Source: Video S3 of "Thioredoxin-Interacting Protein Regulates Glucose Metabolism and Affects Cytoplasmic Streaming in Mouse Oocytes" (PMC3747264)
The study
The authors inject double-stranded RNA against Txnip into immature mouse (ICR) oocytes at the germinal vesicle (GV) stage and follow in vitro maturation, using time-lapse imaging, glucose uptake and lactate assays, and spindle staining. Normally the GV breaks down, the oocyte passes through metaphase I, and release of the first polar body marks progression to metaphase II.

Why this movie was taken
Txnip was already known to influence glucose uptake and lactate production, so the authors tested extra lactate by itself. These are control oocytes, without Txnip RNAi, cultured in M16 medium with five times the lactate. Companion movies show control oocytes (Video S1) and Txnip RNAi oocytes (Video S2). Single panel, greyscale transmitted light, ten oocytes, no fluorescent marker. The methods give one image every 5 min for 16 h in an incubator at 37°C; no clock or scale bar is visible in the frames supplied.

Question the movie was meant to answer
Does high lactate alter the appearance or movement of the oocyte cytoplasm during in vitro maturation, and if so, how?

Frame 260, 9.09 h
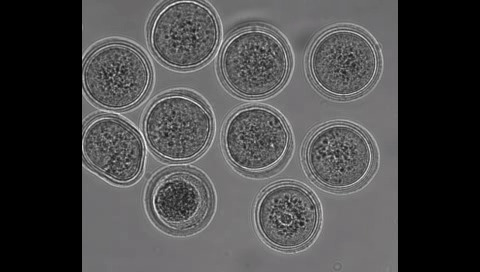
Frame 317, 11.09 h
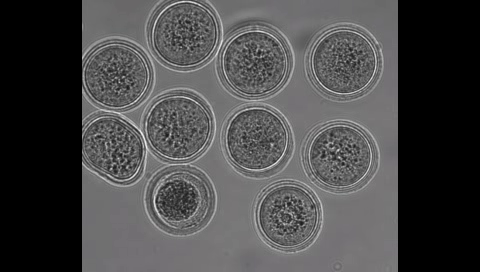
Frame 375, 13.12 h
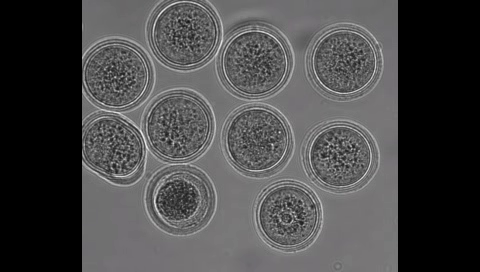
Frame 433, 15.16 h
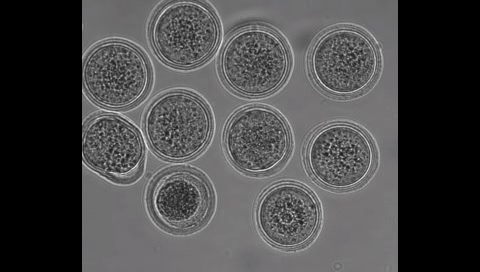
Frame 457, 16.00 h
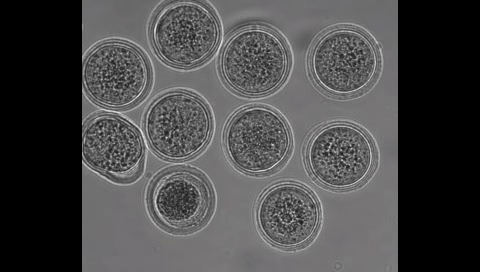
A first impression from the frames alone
Cytoplasmic movement fades cell by cell over hours while membranes stay intact. Seen: granules that scramble between images up to about 9 h keep almost fixed patterns by about 13 h, at different times in different cells, and outlines remain smooth. The staggered onset argues against a focus or compression artefact. Inference: active stirring runs down (ATP, actin network, acidification) or the cytoplasm sets into a gel-like state. The delay of many hours suggests gradual depletion or accumulation more than acute poisoning by lactate.

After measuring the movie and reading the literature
Cytoplasm in high-lactate mouse eggs gradually stops moving
In one dish of immature mouse eggs kept in extra lactate, the contents of all nine intact eggs churned for hours and then slowed almost to a stop, while their outlines stayed intact.

The limits come first: this is one high-lactate dish, with no replicate, wash-out, osmolarity match or ATP, pH or actin readout. The slowing can be measured; its cause cannot.

A maturing mouse oocyte keeps its interior moving. In this movie all nine intact oocytes lose that movement. After removing duplicate frames, I compared each granule pattern with itself 30 minutes later. In eight ordinary oocytes similarity rises from 0.26-0.59 at 6-8 h to 0.89-0.97 at 13-15 h; the ninth was slow already (0.81 to 0.98). A patch-based version agrees. Apparent displacement falls from 0.54-0.85 to 0.10-0.16 pixels per 5 minutes, near the floor. A collapsed oocyte supplies the no-movement reference. Drift and focus do not explain the fall, and outlines stay smooth. Arrest is incomplete: over three hours, live cells still change more than the dead one.

'Cell by cell' is only partly right. Seven of nine cross a common threshold within 1.5 h; one lags, and one with a ringed, germinal-vesicle-like body is early. That single cell hints that the slowing does not need nuclear breakdown.

The other movies differ. Of eight control oocytes, five move more late, one is unchanged and two move less; of eight Txnip RNAi oocytes, six are unchanged and two move more. At 6-7.5 h, patch similarity is 0.43-0.67 in the eight ordinary high-lactate oocytes, 0.74-0.96 in RNAi (8 of 8 above that range) and 0.57-0.90 in controls (6 of 8 above it). So these oocytes begin lively. Late stillness itself is not special: control h and half of the RNAi oocytes match it. What stands out is the shared transition. Control texture is finer and weaker, so that comparison is the less secure.

The paper reports reduced streaming and calls it comparable to Txnip RNAi, without a time course. Only the delayed, progressive route is added here. Its idea that granules obstruct flow is weakened but not excluded: texture is near final strength by 7 h in eight of nine, yet fine contrast still rises later.

Loss of actin-driven stirring under slow stress is my leading inference, since actin loss immobilises droplets in mouse oocytes (PMC7054987). Stiffening, as in acidified yeast (PMC4850707), crowding, osmotic stress and general deterioration remain open. Wash-out at 8, 10 and 13 h with bead tracking and ATP/pH sensors, beside a sodium- and osmolarity-matched control, would decide.

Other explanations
1. Gel-like or glass-like cytoplasm through acidification or energy loss, about 20%. SEEN: slowing with small residual creep. FOR: shown in energy-depleted/acidified yeast (PMC4850707). AGAINST: nothing in the movie separates it from loss of drive.
2. Granules obstruct movement (the authors' proposal), about 15%. AGAINST: texture strength is already at least 88% of its 15 h value at 7 h in 8 of 9 oocytes (C 79%) while 8 of 9 still move. FOR: fine-detail contrast does increase later (E about 15-18 at 6-8 h to 20 at 15 h, G 19 to 24), and granules look denser at the end. Granules were not counted, so crowding is not excluded.
3. General deterioration or a dish effect (temperature, evaporation, handling), about 17%. FOR: one dish, one oocyte collapses early, early stage drift and brightening. AGAINST: control and RNAi dishes in the same protocol show no such dish-wide trend; outlines stay smooth.
4. Osmolarity or sodium rather than lactate: an upstream cause compatible with 1-3, not testable. Methods say only 'five times of lactate'. Radius shows no large late shrinkage, but C, G and I lose 1.5-2 px of about 31 from 2 h to 16 h, so modest shrinkage is possible.
5. Focus, drift or codec artefact, about 3%: see checks.

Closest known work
Nearest: PMC3747264 (source, opened), same movie: reports reduced streaming in high lactate. Left as new: only that the reduction is delayed and progressive, with a mobile phase first. PMC7054987 (passages opened): mouse oocytes, actin loss makes droplets almost immobile; drug, not metabolite. PMC4850707 (passages opened): energy loss/acidification immobilises organelles in yeast; not oocytes. PMC4966953 (passages opened): normal mouse MII streaming by PIV; no arrest. PMC3523671 (Yi 2011) not available. Ten searches gave no other high-lactate time course of oocyte cytoplasm; the search covers titles and abstracts of open papers only.

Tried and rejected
Raw frame differences: rejected, 266 of 457 steps are duplicates or near-duplicates. Codec step at 8.4 h and blur as causes: rejected. Centre-first or edge-first slowing: inner and outer zones slow together. Size comparison between movies: dropped, the radius fit fails for several control/RNAi cells. Whole-area comparison with controls alone: insufficient because folds and polar bodies enter, so repeated with patches. My first draft's counts for control and RNAi, its bin label for a check, and its statement that one RNAi oocyte 'moves throughout' were wrong and are corrected: RNAi d slows near 6-8 h (0.76) and moves again. Checks gave no usable paper.

